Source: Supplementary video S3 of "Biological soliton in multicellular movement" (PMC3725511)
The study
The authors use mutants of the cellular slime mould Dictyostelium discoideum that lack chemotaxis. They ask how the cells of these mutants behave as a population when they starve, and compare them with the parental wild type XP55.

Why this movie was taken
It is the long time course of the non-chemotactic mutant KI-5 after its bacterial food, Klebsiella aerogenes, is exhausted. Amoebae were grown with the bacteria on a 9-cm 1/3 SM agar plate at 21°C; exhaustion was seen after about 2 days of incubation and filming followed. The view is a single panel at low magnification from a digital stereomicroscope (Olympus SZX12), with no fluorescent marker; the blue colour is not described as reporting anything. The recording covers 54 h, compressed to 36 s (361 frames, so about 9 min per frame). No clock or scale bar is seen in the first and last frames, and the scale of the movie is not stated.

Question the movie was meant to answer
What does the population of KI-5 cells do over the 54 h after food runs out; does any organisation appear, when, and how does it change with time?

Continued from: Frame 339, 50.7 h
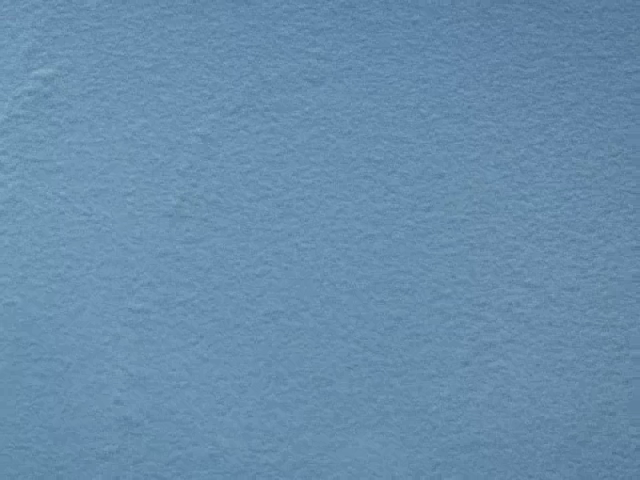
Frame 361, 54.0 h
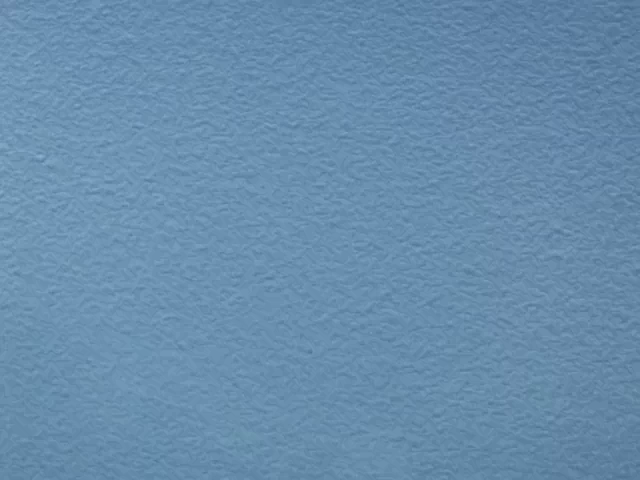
The starving sheet ends almost flat, as the last row gives its cells back to the layer or carries them out at the left margin. The second row keeps advancing as a faint line: a small clump stands out near its lower end at 51.3 h and is farther left at 51.8 h, so a few cells keep the heading after most of their neighbours are lost. Only traces remain at 52.4 h, and the last clump reaches the left margin by about 53 h. The short row at lower right fades by about 52 h. The sharper grain in the last frame is probably compression.

Over 54 h, these cells, though non-chemotactic, organised from a few travelling heaps at about 2 to 3 h into ridges by about 5 h, then long fronts that crossed, then sparse rows, and built no lasting aggregate or fruiting body. Contact following and adhesion probably sustained the fronts. The relief is now lower than at any time since the first hour or two, and no new row is clearly entering, but a few more hours would be needed to tell exhaustion from another pause.

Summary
Starving KI-5 amoebae, which cannot follow chemical gradients, organise into travelling groups without building a lasting aggregate. The sheet is smooth at 0 h and roughens from about 1.5 h. A few heaps travel by 2 to 3 h, and by 4.9 h there are ridges that merge, split and keep their headings. By 9.2 h these have become long curved fronts, which pile cells into angular networks on the right at 10 to 13 h. Relief is lowest at about 15 h, but faint fronts still cross the sheet and thicken into the next generation. A beaded and a thick front meet at about 17.4 h and form an X at 19.4 h, and a Y-shaped junction advances from about 21 h. From about 28 h only sparse rows remain. They enter from both sides, cross at about 36 and 38.7 to 40.8 h, then run leftward until they leave or disperse by about 53 h.

Cells probably crawl, adhere where they touch and follow their neighbours. Single cells are not resolved here. In other work, KI bands move faster than their cells, which enter at the front and leave at the back (PMC7213982), so these fronts are probably moving zones of crowding.

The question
The movie answers the descriptive question clearly for this field. After food runs out, the population does organise: heaps travel from about 2 to 3 h, ridges are well developed by 5 to 6 h, long fronts by 9.2 h, crossing fronts and moving junctions at 17 to 25 h, and sparse rows from about 25 to 53 h. Relief is strongest near 5 and 20 h. Only the end, near 53 to 54 h, lacks a clear travelling group. No fixed aggregation centre, slug or fruiting body is seen, whereas the companion 24 h recording of wild-type XP55 shows streams by about 4 h and fruiting bodies by about 15 h.

It answers only partly how this works. Fronts come through meetings at 7.7, 17 to 20 and 39 to 41 h on unchanged courses, but cells are not tracked, and much of the activity enters or leaves the field.

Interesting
First, fronts keep their heading and pace through changes of shape and through collisions; ridges, mounds, arcs and late rows all move at about 8 to 10% of the field's width per hour. Speed may therefore be set by the crawling cells and not by a group's size. I am fairly sure that fronts cross, but unsure how, since exchange or rebound of cells would look similar. Mixing two differently labelled populations and tracking cells through a crossing would separate these. In other work, cells lacking TgrB1 form no bands (PMC7213982).

Second, fronts cross ground that earlier ones have swept, and a faint row can thicken as it goes. The sheet may be a reservoir that restocks fronts. From about 30 h four rows enter from the right about 3 to 4 h apart, then a weak fifth about 6 h later, which hints at a preferred spacing but is too few to prove a rhythm. Photoconverting sheet cells ahead of a front, and filming a whole plate, would test both.

Third, broad early fronts give way to beaded, sparse rows. Falling density, spent energy or changed adhesion could cause this; I am confident of the trend only in this field. Varying starting density, measuring ATP and adhesion proteins over time, and adding fresh cells late would separate these.

